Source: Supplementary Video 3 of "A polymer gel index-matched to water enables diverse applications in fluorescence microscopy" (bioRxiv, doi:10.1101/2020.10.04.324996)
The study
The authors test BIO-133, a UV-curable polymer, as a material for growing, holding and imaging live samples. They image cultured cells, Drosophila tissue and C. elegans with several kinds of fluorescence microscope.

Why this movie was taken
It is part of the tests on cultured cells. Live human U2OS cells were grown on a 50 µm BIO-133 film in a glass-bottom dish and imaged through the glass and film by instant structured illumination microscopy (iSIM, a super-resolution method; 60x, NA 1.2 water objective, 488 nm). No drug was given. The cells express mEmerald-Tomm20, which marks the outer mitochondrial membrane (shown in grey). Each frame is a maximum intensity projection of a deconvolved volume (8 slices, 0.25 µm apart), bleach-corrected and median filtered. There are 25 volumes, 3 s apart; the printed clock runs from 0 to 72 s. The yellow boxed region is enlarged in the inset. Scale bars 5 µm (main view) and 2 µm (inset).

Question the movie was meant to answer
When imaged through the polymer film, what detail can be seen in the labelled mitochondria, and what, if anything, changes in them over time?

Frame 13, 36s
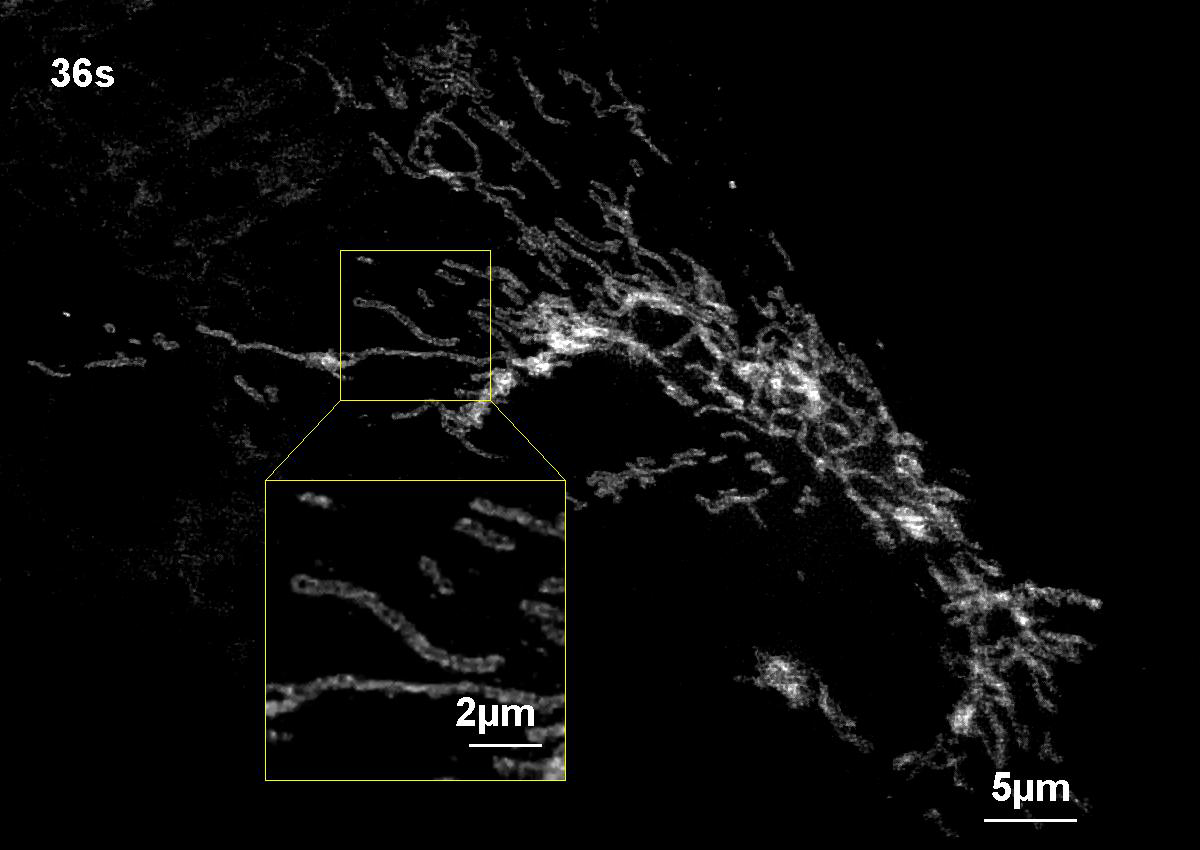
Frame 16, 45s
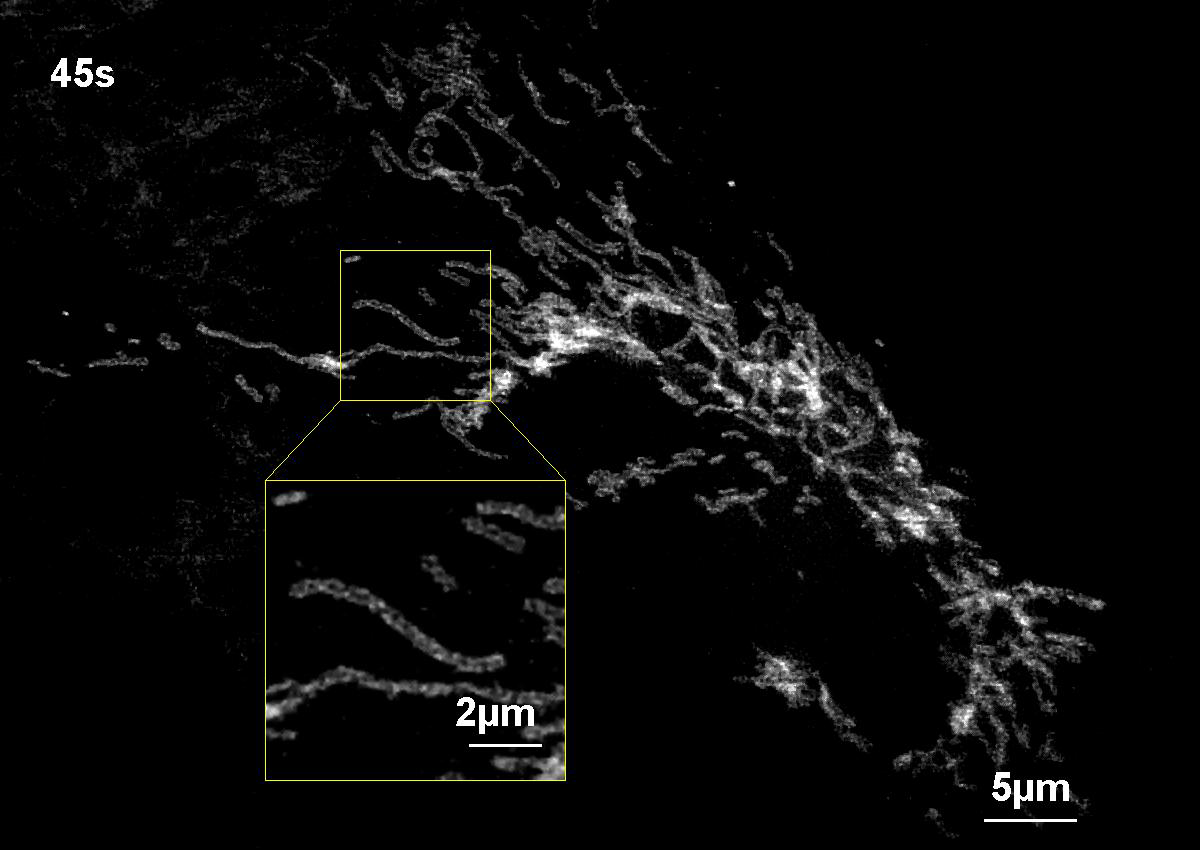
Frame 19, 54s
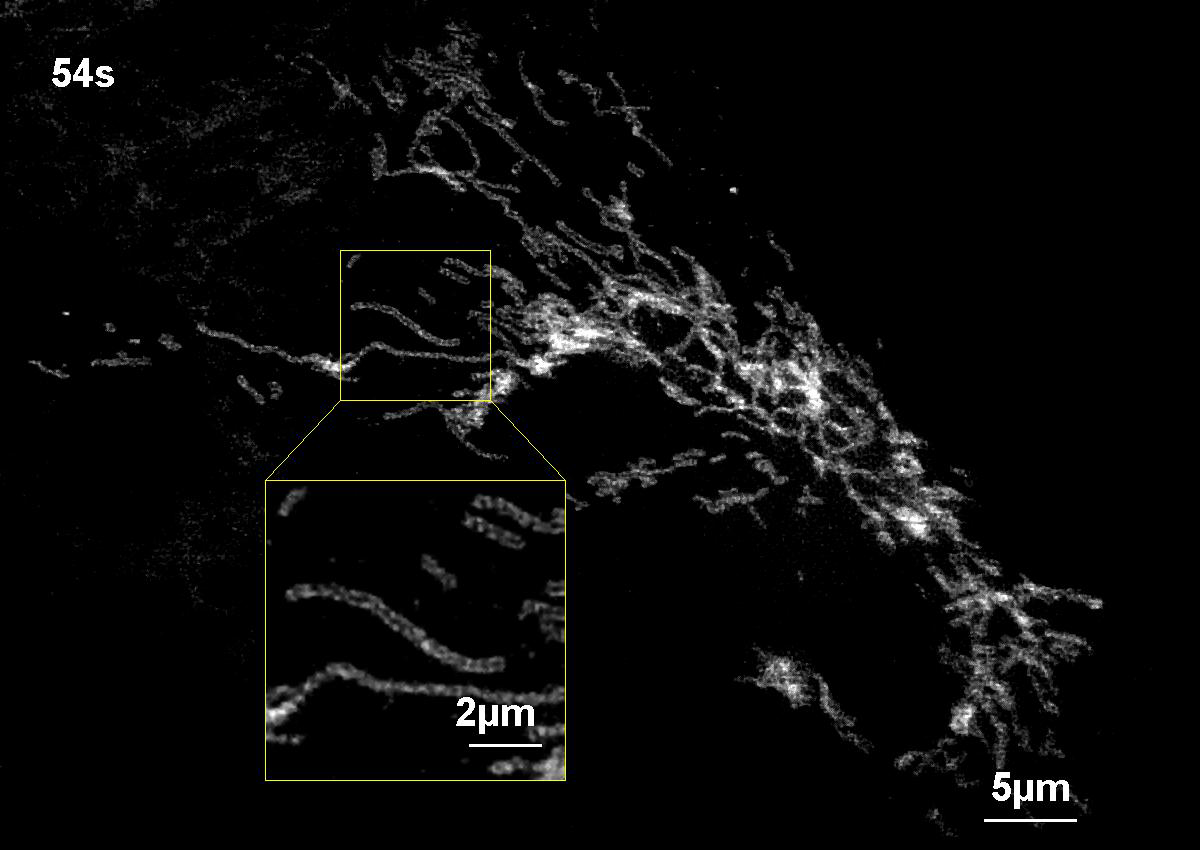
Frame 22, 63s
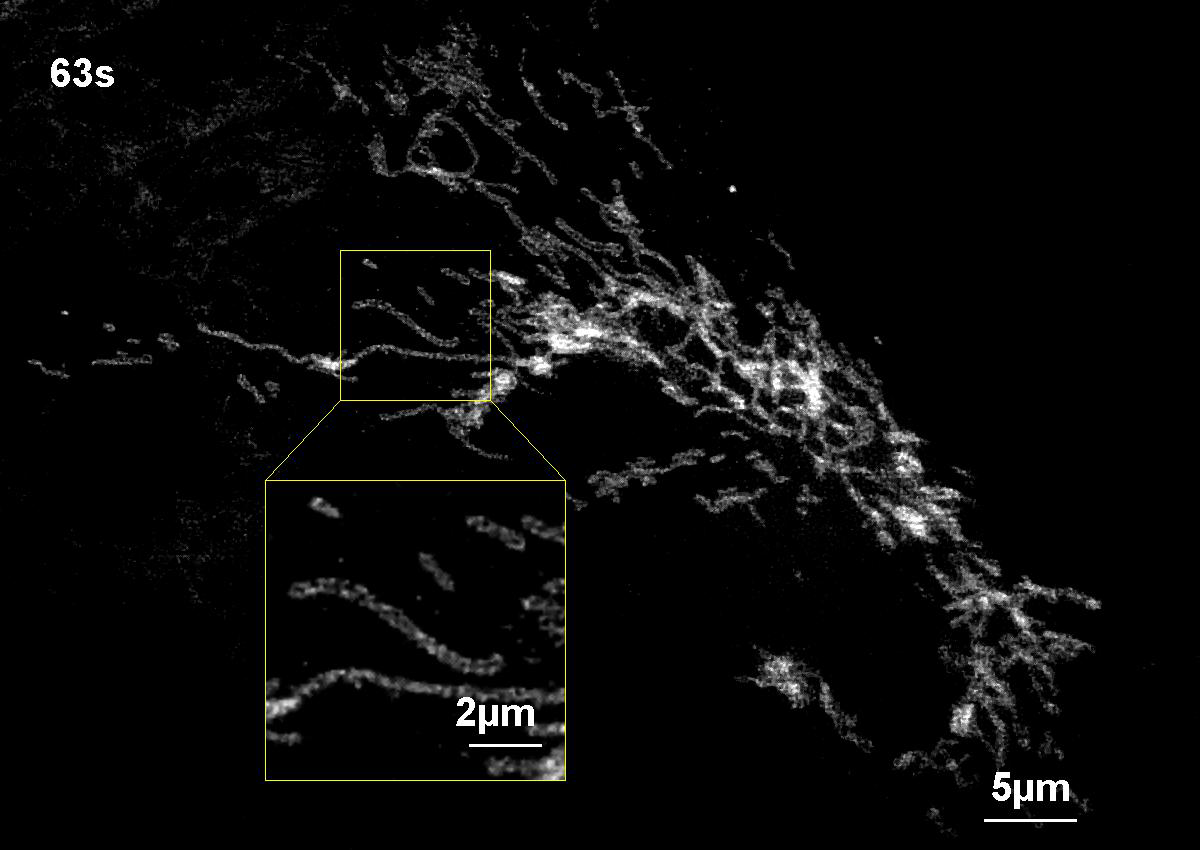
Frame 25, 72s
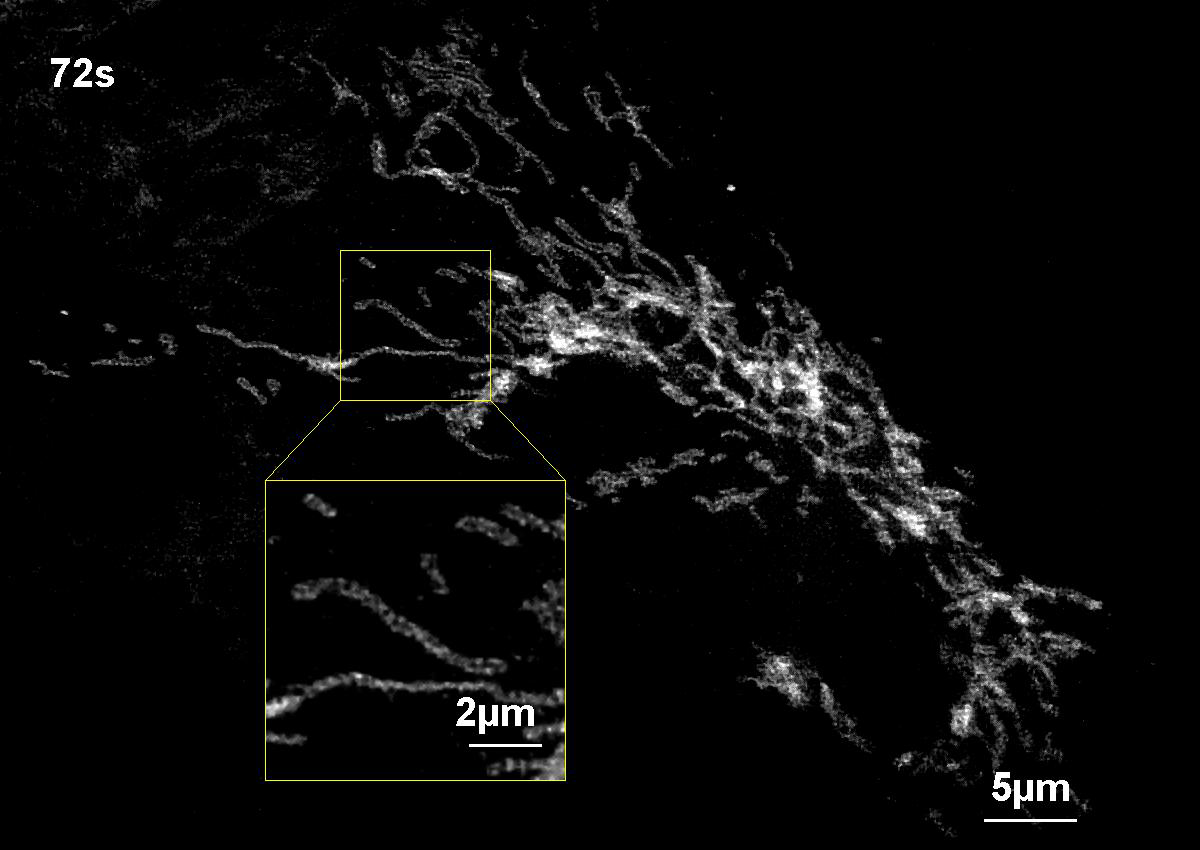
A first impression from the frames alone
The smallest mitochondrion makes a U-turn and probably keeps the same end in front when it reverses. The frames show it running outward to about 48 s, turning upright by 54-57 s, passing upright by 60 s, then lying flatter and about 0.9 µm nearer the cell body at 63 s. Following the rotation in one sense from about 36 s, the total turn is close to a half turn. The end that led outward would then point toward the cell body on the way back. A simple switch from kinesin to dynein on one track would more naturally back the organelle up with its old rear end leading. A U-turn suggests (inference) that motors or a tether are concentrated at one pole, which is pulled onto a crossing or antiparallel track. The notes describe a pivot and reversal but not this end-for-end turn.

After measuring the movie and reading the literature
One small mitochondrion turns around while reversing
One small mitochondrion (0.85 µm long) ran outward, bent at its front end, swung through about 135 degrees and moved back toward the cell centre, probably with the same end in front, although one 3-second gap leaves the other end possible.

What cannot be tested comes first. To know which end leads the return one needs a mark on one end, or faster sampling between 57 and 60 s. Neither exists. Matching the ends by brightness is at chance where the answer is known (101 of 190 pairs), and gives 52 of 100 across the turn; its slight lean in single comparisons is against the claim. Microtubules and motors are unlabelled.

What is seen is one event. The smallest mitochondrion in the boxed region jitters until 30 s, runs about 1.75 µm outward by 48 s, swings through 135° by 63 s, and ends 0.86 µm nearer the cell body than at 57 s, where it stalls. Its length stays near 0.85 µm and no similar object is close by, so neither a swap nor a large tilt in depth is likely. Resting angle noise is under 6° per frame. The rotation is one-signed during the turn, but not over the whole period the first reader gave.

The way the turn proceeds favours the same end leading. At 51-54 s the outward end hooks back. Taking the smaller rotation at each step, that end moves inward at 5 of 5 steps from 48 to 63 s, while the other end lags. Two facts cut against it. The step at 57-60 s is +73° or -107°, and the second, though it needs 45% more movement, is not excluded. And in the first return step both ends move inward, as in a brief back-up. I put same-end leading at about 75%.

How common is it? Only 1 of 16 short mitochondria tracked in this movie does it. In Video 1, the only other movie able to show it, no mitochondrion makes the full U-turn. One there does swing from 15° to 136° in six frames, in steps of at most 46°, with one end ahead. So turning led by one end occurs in a second cell; reversal by such a turn is seen once.

The cause is inference. A contact near the front tip engaging another microtubule would fit; so would a microtubule that moves, or a rear end caught while the front swings past. A lasting motor pole is not shown.

The paper's Fig. 2f,g shows another region of this cell at earlier times, and the text passages and supplement do not mention turning. The nearest paper opened shows kinesin-1 and RIC-7 at the leading end of moving mitochondria; rotation at reversals is reported for endosomes (cited). What remains is a single, measured case worth faster imaging with labelled microtubules.

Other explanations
1. Old rear end leads (-107° between 57 and 60 s). For: allowed by the sampling; brightness leans weakly this way. Against: a steady turn would have to reverse, with 45% more end movement. About 20%.
2. Tumble through z between frames. Against: projected length 0.81 µm or more during the turn. About 3%.
3. Drift, swapped object or overlay line. Against: one isolated rod, others stable; the line touches only the outer tip at 48 s. About 2%.
Within the same-end outcome, the cause may instead be a moving or bending microtubule, ER or local flow dragging the organelle (the long tubule nearby also bends at 36-60 s; against, neighbouring short mitochondria do not turn with it), or a rear end caught while the front swings past. Together about 35%; not separable here.

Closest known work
Nearest opened: PMC10369933 (passages): RIC-7 and kinesin-1 gather at the leading end of mitochondria moving outward in C. elegans axons. Same: one-ended pulling. Differs: neurons, labelled motors, no turn in the passages read. Left as new: one unlabelled case of a turn at a reversal.
PMC11304332 (opened, passages): endosome angular jumps; it cites Kaplan 2018 for more endosome rotation after reversal (PMC5846296, could not be opened). Same: rotation tied to reversal. Differs: endosomes.
PMC6013701 (opened, passages): rod-shaped mitochondria, tips tracked, reversals noted. Differs: length, not rotation.
PMC10008531 (opened, passages): mitochondria align with microtubules. Differs: no turn in the passages read.
PMC7478960: abstract only. PMC6026372: could not be opened.

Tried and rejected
Brightness matching to label ends: at chance on known frames (101/190; 14/23 and 14/20), so set aside, though its weak lean is against my reading. Census in Video 3: recovers the known turn (162° net) and no other in 16 tracks. Census in Video 1: few isolated rods; two of six listed tracks are static axis labels; one pivot, no reversed run; its tracking merges with a neighbouring tubule at frames 47-48, which are excluded. First tracker jumped object at frame 17, replaced in a check. Literature searches for U-turn, turnaround and reorientation returned no matching mitochondrial case; they match titles and abstracts only.

